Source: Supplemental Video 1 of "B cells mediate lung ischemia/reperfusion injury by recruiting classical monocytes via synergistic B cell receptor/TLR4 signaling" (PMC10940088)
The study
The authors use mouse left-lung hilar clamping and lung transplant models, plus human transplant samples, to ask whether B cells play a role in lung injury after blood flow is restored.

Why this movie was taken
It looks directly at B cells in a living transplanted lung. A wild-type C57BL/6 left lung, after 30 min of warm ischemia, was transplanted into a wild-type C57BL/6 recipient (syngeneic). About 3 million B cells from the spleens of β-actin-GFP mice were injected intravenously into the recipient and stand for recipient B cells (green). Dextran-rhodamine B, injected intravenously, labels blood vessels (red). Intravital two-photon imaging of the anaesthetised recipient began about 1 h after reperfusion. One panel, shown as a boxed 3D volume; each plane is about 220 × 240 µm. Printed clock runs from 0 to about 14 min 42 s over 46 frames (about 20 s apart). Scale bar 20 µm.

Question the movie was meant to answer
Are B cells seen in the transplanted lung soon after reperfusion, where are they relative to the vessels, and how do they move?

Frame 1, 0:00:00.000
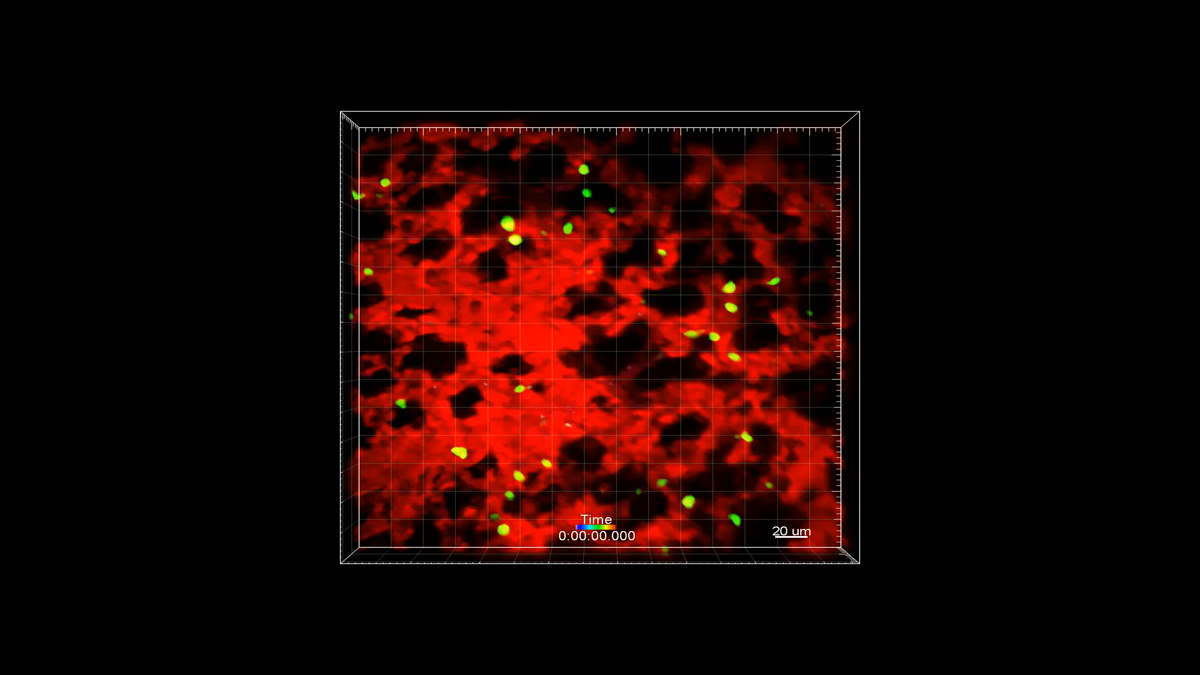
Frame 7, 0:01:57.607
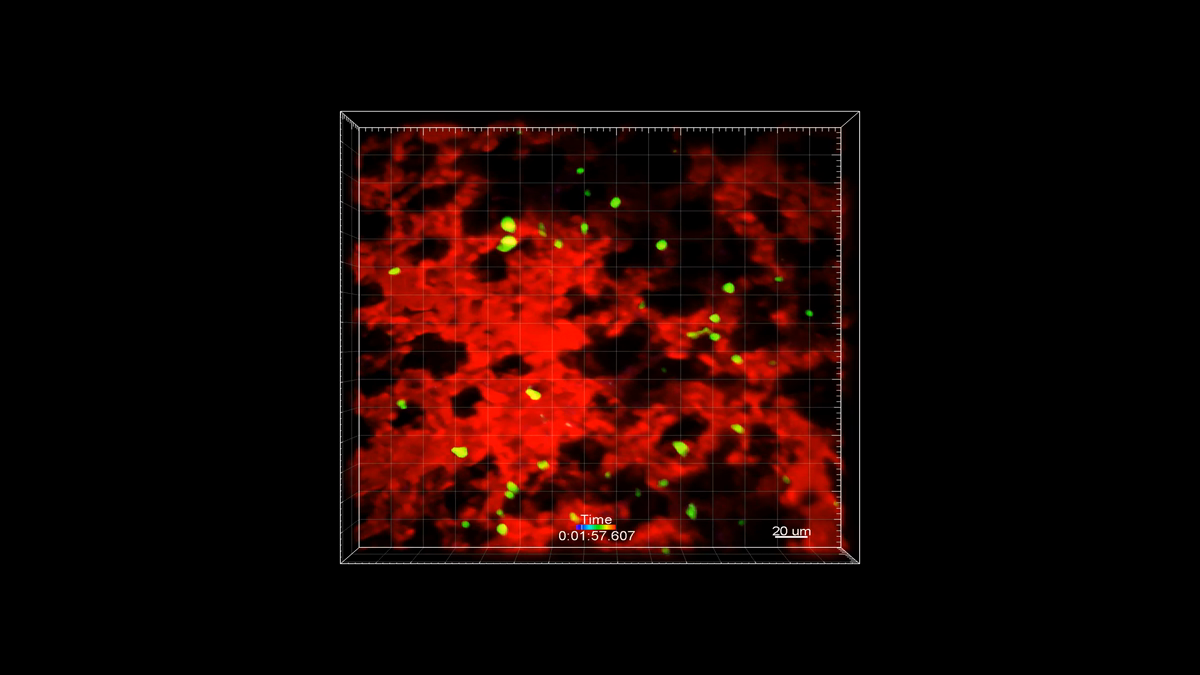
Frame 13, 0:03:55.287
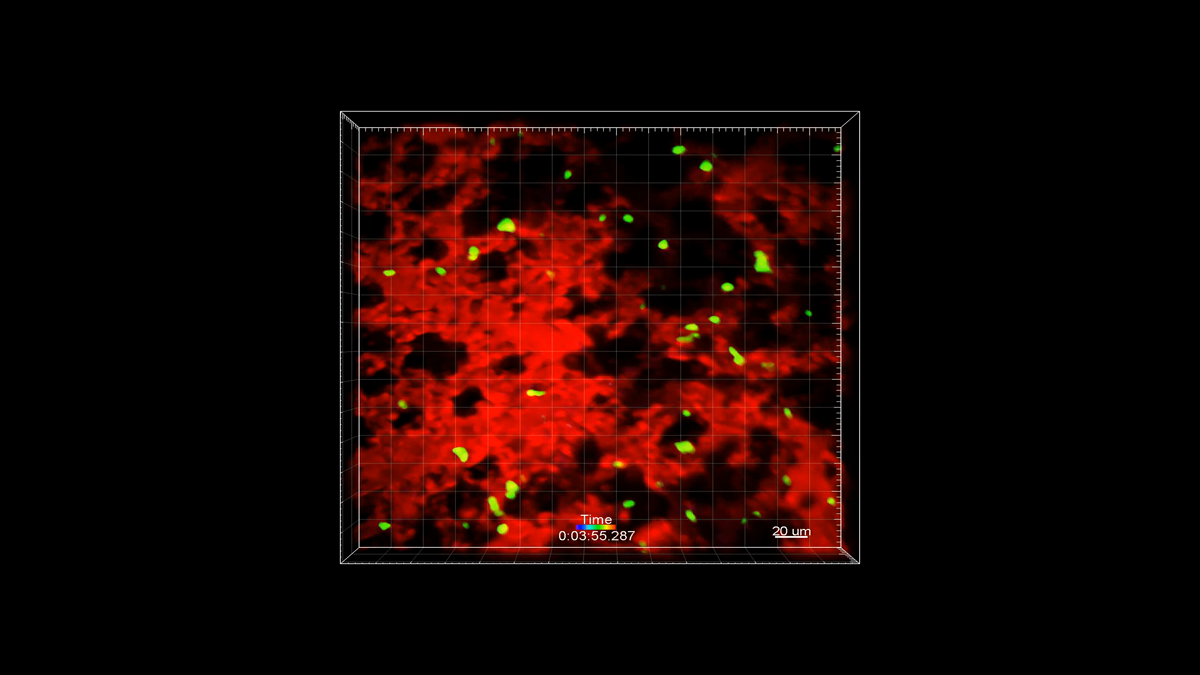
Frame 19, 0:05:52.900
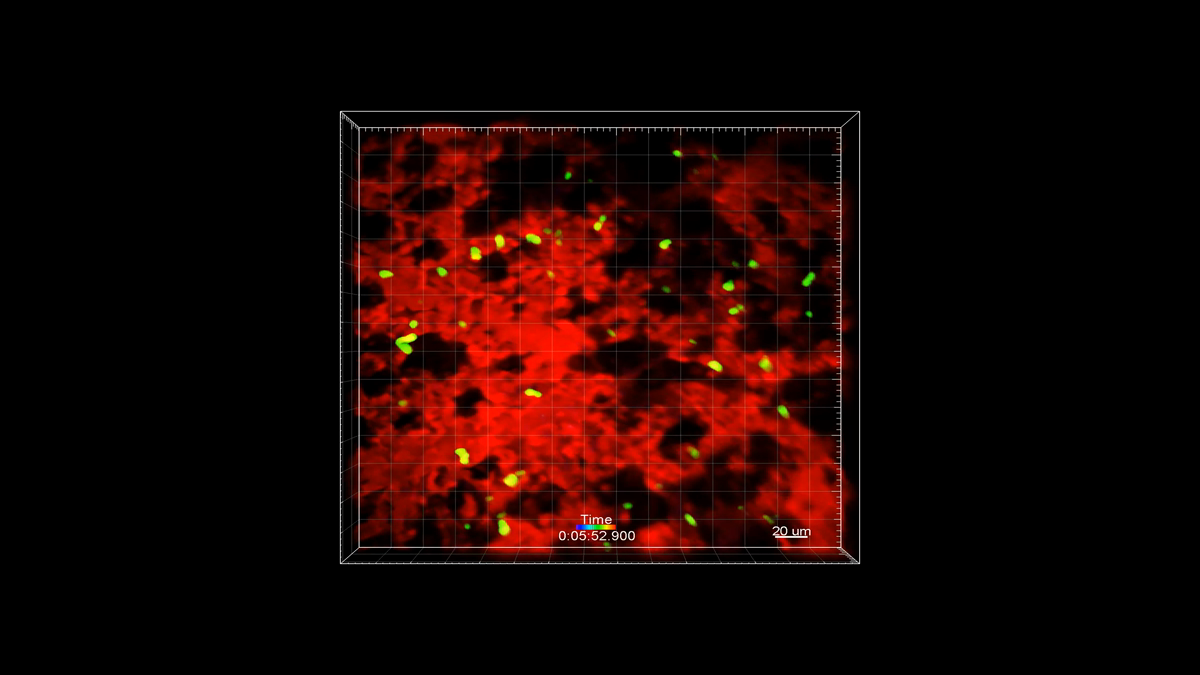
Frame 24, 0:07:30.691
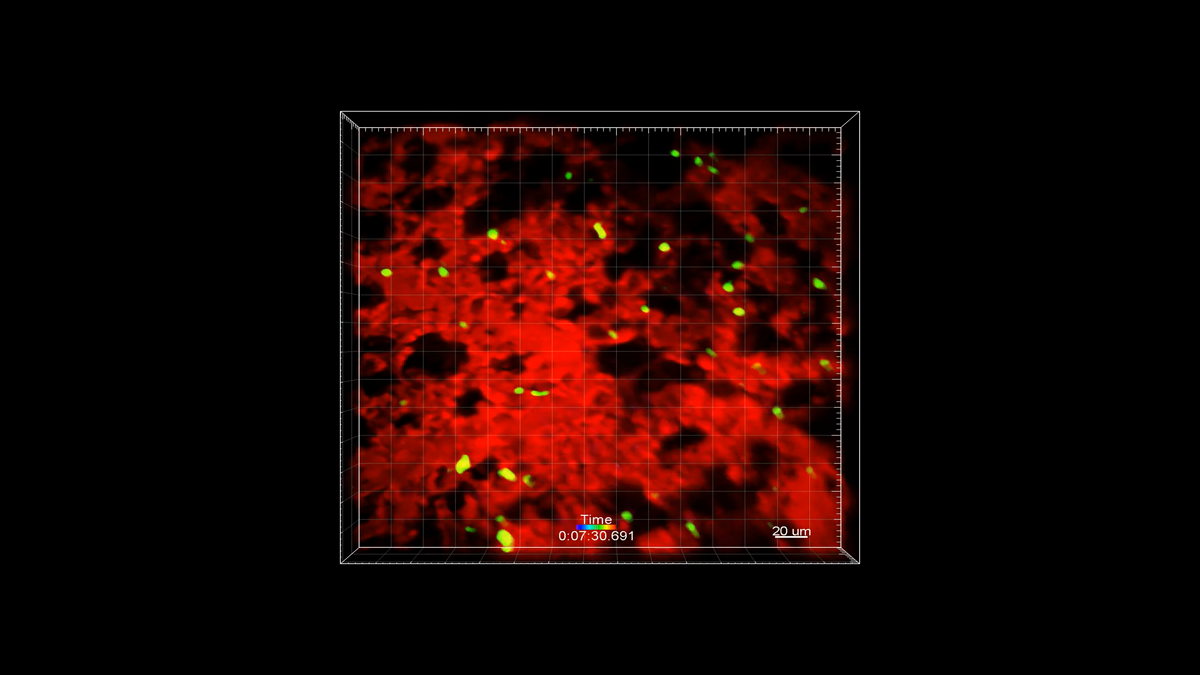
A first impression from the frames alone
One B cell appears to switch from arrest to crawling, reverse, and arrest again. The notes describe a lodged lower-left cell and a crawling lower-septal cell. On the sheets they look like the same cell. It holds its site until about 5:13 and looks bilobed from about 3:55. It then steps along the airspace rim, most clearly between 7:30 and 9:28, backs up a few µm by about 12:05, and sits round and bright until the end. Known: lymphocytes can switch between adhesion and crawling. Inference: the bilobed shape before departure could be polarisation, so immobile and crawling cells may be states of one cell and not separate subsets. Two cells swapping in unseen time, or local sliding of tissue, remain possible.

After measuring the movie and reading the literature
A transferred B cell stops, crawls, backs up, stops
In a freshly transplanted mouse lung, one of 20 B cells followed for at least 20 frames cleanly stayed put, crawled about 15 micrometres, backed up about 7 and stopped again, with too little tissue movement at its site to explain this.

What could not be tested comes first. The movie is a rendered view without depth, so true path length and the side of the vessel wall are unknown. There is no uninjured control, flow measurement or adhesion blockade. The cause of the behaviour is therefore untested.

The behaviour itself is real, and it belongs to one cell. A bright GFP-positive B cell at the lower left is found in all 46 frames, never moves more than 2.6 µm between frames, and overlaps its previous outline by at least 75%. It sits still for four minutes, pushes a lobe downward, pulls it back, and leaves at about 5:33. It crawls 15 µm at about 3.9 µm/min, pauses, retreats about 7 µm, and settles as a rounded cell.

Moving tissue was the main worry. Lung to the lower right slides from about f23. A first registration that did not fully mask the cell gave a 6 µm shift at its site with a small return. With the cell masked the shift is about 2.5 µm, without return. Either value leaves most of the crawl unexplained, the cell leaves before the slide, and a neighbour goes the other way. The projected area grows, so some movement in depth is likely.

How general is it? Among 20 tracks of at least 20 frames, the whole cycle is clean in one, this cell. Eight tracks contain both arrest and crawling, but after removing weak links, a dividing object and a cell in sliding tissue, two remain. Nine show arrest only and three crawling only. So immobile and crawling can be states of one cell, but the field does not show that all slow cells switch, and separate tendencies remain possible. The bilobed shape fits probing; it does not predict departure, because it retracts first and elongation hardly correlates with step size.

Supplemental Video 2 shows parts of the behaviour, a crawl then a stop and a rest then a start, but not the full cycle.

The paper says that some B cells flow rapidly and others transit more slowly; Fig 8H shows three stills, and neither the passages read nor the supplement text reports tracks. Lung B cells pausing on endothelium are known, and lung memory B cells passing from low to high motility are reported. What is left as new is reversal and re-arrest by one transferred B cell in a reperfused graft: a small new case of a known kind.

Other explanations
1. Local tissue sliding (0.07). For: unmasked registration gives 6.1 µm and a small return; neighbouring tissue to the lower right slides from f23-24. Against: the cell leaves at f18-20, before it; masked site shift is about 2.5 µm with no return; direct f30-to-f42 matching also shows no return; a neighbour about 45 px away goes the opposite way.
2. Two cells swapping or merging (0.06). For: bilobed at f13-15 and f19-20, larger area from f24, dim spot beside it f22-33; another cell in the field does divide into two paths. Against: at least 75% overlap throughout, no incoming bright cell in the crops, one bright body before and after.
3. Passive rocking by flow, vessel opening or depth motion as sole cause (0.07). For: rhodamine pattern changes at f23-28; area changes. Against: lobe, retraction and tail shapes; steady 3-4 µm/min. Not directly tested.
Polarisation as a trigger, separate point: 1 departure only; aspect ratio already reaches 1.7 in f1-12, the lobe retracts first, and aspect ratio against step gives r = 0.11 here and -0.05 to 0.41 in six tracks. Not supported.

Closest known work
Nearest: PMC9044924 (opened, passages). Lung resident memory B cells probe alveolar walls, and after influenza rechallenge "occasionally, we detected cells undergoing the transition from low to high motility". Same: lung B cells, a single cell going from slow to motile. Differs: memory cells, explants, 24 h after rechallenge. Left as new: reversal and re-arrest of one transferred splenic B cell in a reperfused graft, in one cell.
PMC7455131 (opened, passages): lung intravital microscopy; B cells flow fast, transit slowly, or pause on endothelium. Differs: no injury or transplant; switching not described in the passages read.
PMC5821889 (opened, passages): CD4 T cells in glomerular capillaries are static or crawl at about 9 µm/min. Differs: T cells, kidney; cells classed as one or the other.
PMC5321563 (opened, passages): lymphocyte crawling within liver endothelium; more distant.
PMC8485030, PMC8026186: search entries only.

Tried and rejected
Duplicate or spliced frames: none. Drift as sole cause: rejected by masked local registration and kymograph, although unmasked registration gave a larger shift. Cell swap: not favoured. Elongation predicting movement: weak or absent. Repeats not counted: (519,388) divides; (787,412) and (688,501) lie in tissue sliding 13.9 and 17.1 µm; (662,252), (368,271), (583,169) and (688,501) have overlaps below 50%; the (662,252) low value is at f1, before its f28-46 crawl, so that exclusion is strict. (440,270) returns 7.3 µm by the reversal measure without a crawl episode, so that measure alone is noisy. First multi-cell script gave no output, rewritten. Video 2 detector picked up two box-edge objects, ignored. A recalled paper on marginating lung B cells was not returned by search and is not used.

